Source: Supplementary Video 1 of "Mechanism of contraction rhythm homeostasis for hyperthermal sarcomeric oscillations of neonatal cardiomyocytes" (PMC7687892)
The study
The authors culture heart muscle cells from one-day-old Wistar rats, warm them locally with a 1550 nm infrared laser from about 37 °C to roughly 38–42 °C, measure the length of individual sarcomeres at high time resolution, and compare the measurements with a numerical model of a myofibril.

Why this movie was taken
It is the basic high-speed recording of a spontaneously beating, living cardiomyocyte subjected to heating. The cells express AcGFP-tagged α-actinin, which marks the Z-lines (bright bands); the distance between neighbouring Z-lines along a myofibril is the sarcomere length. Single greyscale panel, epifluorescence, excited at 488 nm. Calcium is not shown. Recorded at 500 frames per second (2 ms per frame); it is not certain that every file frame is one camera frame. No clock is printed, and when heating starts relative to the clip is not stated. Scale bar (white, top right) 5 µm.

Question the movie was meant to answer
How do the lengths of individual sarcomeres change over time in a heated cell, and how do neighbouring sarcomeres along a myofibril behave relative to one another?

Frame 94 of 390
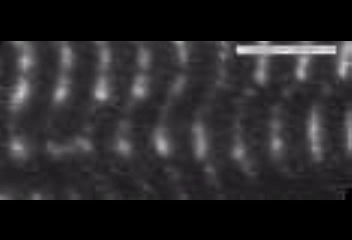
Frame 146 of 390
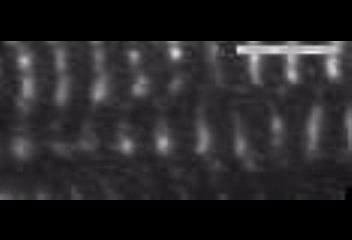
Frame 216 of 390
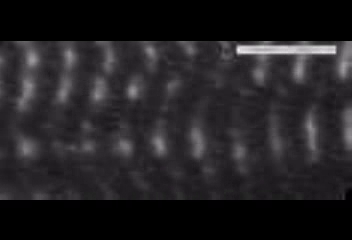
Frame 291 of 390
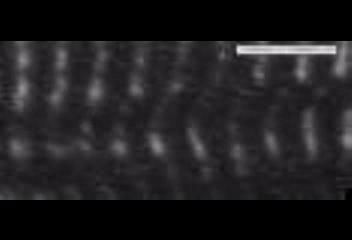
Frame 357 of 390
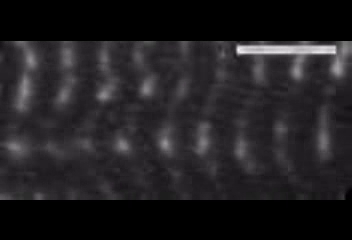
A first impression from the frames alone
The fast rhythm keeps its tempo while each slow beat changes its amplitude. Seen: sarcomeres lengthen and shorten every four to five frames throughout. The swings are small when the fibril is most contracted (177-183, 198-205) and about twice as large as it re-extends. Inference: activation may set how many cross-bridges take part and how readily they yield, while temperature-dependent cycling kinetics set the period. With only four or five frames per cycle, a modest change of period within a beat would be missed.

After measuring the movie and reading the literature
Heated heart sarcomeres vary swing, nearly keep tempo
In one warmed newborn-rat heart cell, the fast sarcomere oscillation roughly doubled in size as the fibril re-extended in 11 of 11 slow beats while its tempo moved by only about 10%, which is the main published result of the paper the movie comes from.

When this newborn-rat heart cell is warmed, its sarcomeres begin a fast oscillation on top of the slow beat. The reader saw it keep its tempo while growing and shrinking within each beat. That is correct, and it is the headline of the source paper.

Three tests could not be run: calcium is not imaged, temperature is not stepped, and the full-rate recording is not supplied. What follows concerns one cell.

I tracked twelve sarcomeres in three strands; no frames repeat. From about frame 85 each swings by 172-237 nm on average, about every 4.2 frames, on a slow beat of about 23 frames. At about 30 file frames per second, as the pre-heating beat implies, these become about 7 and 1.3 Hz, matching Fig. 1. The file therefore appears decimated, but a 7 Hz rhythm would not be aliased.

The amplitude claim holds. Swings average about 120 nm as the fibril contracts and 305 nm as it re-extends. The increase occurs in 11 of 11 beats, 120 of 132 sarcomere-beats and, on average, 12 of 12 sarcomeres. Against it, correlation with length itself is weak (0.34), and absent or negative in two sarcomeres, because large swings precede greatest length. My first analysis found no modulation because its filter was wrong.

The tempo claim holds approximately. Period varies by 15%, amplitude by 44%. Tested as the paper does, the largest and smallest cycles of each beat do not differ: 4.09 against 4.03 frames, 58 of 120, p = 0.60. Sorted by beat phase, however, the period is 4.07 frames extended and 4.46 contracted in 11 of 11 beats. So the reader's refutation criterion is weakly touched. Simulated constant-period oscillations whose shape changes within the beat imitate the peak-timing shift and the modulation depth, though not the trough-timing shift. I treat this as an unproven lead. The paper's 500 fps plots show no clear trend.

The interpretation is close to the authors' own, and untested here. Their simulation gives large swings when few myosins are active at low calcium, while normalised state fractions, and hence the period, stay constant. It also requires coupling along the sarcomere chain: a single simulated half-sarcomere loses its constant period, which the reader's account omits.

Verdict: real and well measured, but already published. Supplementary Fig. 1 appears to show this very field. The nearest paper is the source itself, PMC7687892, restated in PMC8996058 and PMC13542557. Only the small beat-phase period shift is unreported in what I read; settling it needs the original 500 fps traces sorted by beat phase.

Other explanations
1. Alias from dropped frames. At 2 ms per file frame the pre-heating beat (about 30 frames) would be about 16 Hz; at about 30 file frames/s slow and fast become about 1.3 and 7 Hz, as in Fig. 1 (1.4 and 7.6 Hz). The clip therefore appears decimated (inference), and 7 Hz is below the 15 Hz limit. About 3%.
2. Tracking noise or blur. Swings far exceed quiet-diastole motion. About 1%.
3. Slow-beat harmonics in the fast band. Beat-locked power is 2-17% against about 9% by chance. About 3%.
4. Loss of synchrony mimicking a smaller swing. Excluded: measured per sarcomere.
5. For the small period shift only: waveform shape changing within the beat at about 4 samples per cycle. Constant-period simulations with changing skew reproduce the band-passed modulation depth (0.059-0.067 vs 0.060 observed) and the peak-interval shift (0.86 vs 0.67 frames), but not the trough-interval shift (at most 0.25 vs 0.56). Partly viable, about 45%.

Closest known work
PMC7687892 (source, opened): nearest; same movie, same finding. Left as new: only the unconfirmed roughly 10% beat-phase period shift. PMC8996058 (opened, passages): names the constant period 'contraction rhythm homeostasis'; same claim. PMC13542557 (opened, passages): 2026 reanalysis of 500 fps recordings for neighbour phase switching; states that warmed cells keep the period while amplitude changes, citing Shintani 2022 (BBRC 611, not opened). The 2015 discovery paper was not opened (known from citations). PMC13574337 (not opened, search result): sarcomere heterogeneity in human stem-cell-derived heart cells; different question.

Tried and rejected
Checks used filter edges relative to Nyquist, so they selected the wrong band and showed no significant amplitude modulation (p about 0.3; up1 0.08) and a period near 7.7 frames; rejected. A check corrects this and recovers a synthetic 3-fold modulation as 2.85.
Explaining the period shift: constant-period and frequency-jitter surrogates fail (95th percentile 0.005 and 0.012 vs 0.061); beat-locked mean removal leaves it; peak detection threshold does not remove it (3.86 vs 4.53 at 30 nm to 4.16 vs 4.68 at 130 nm), though more contracted-phase intervals are discarded as missed cycles at high thresholds (44 vs 8 at 130 nm). Changing-skew simulations do imitate part of it, so I no longer claim it. Neighbour phase relations were weak (coherence 0.17-0.48) and not pursued.

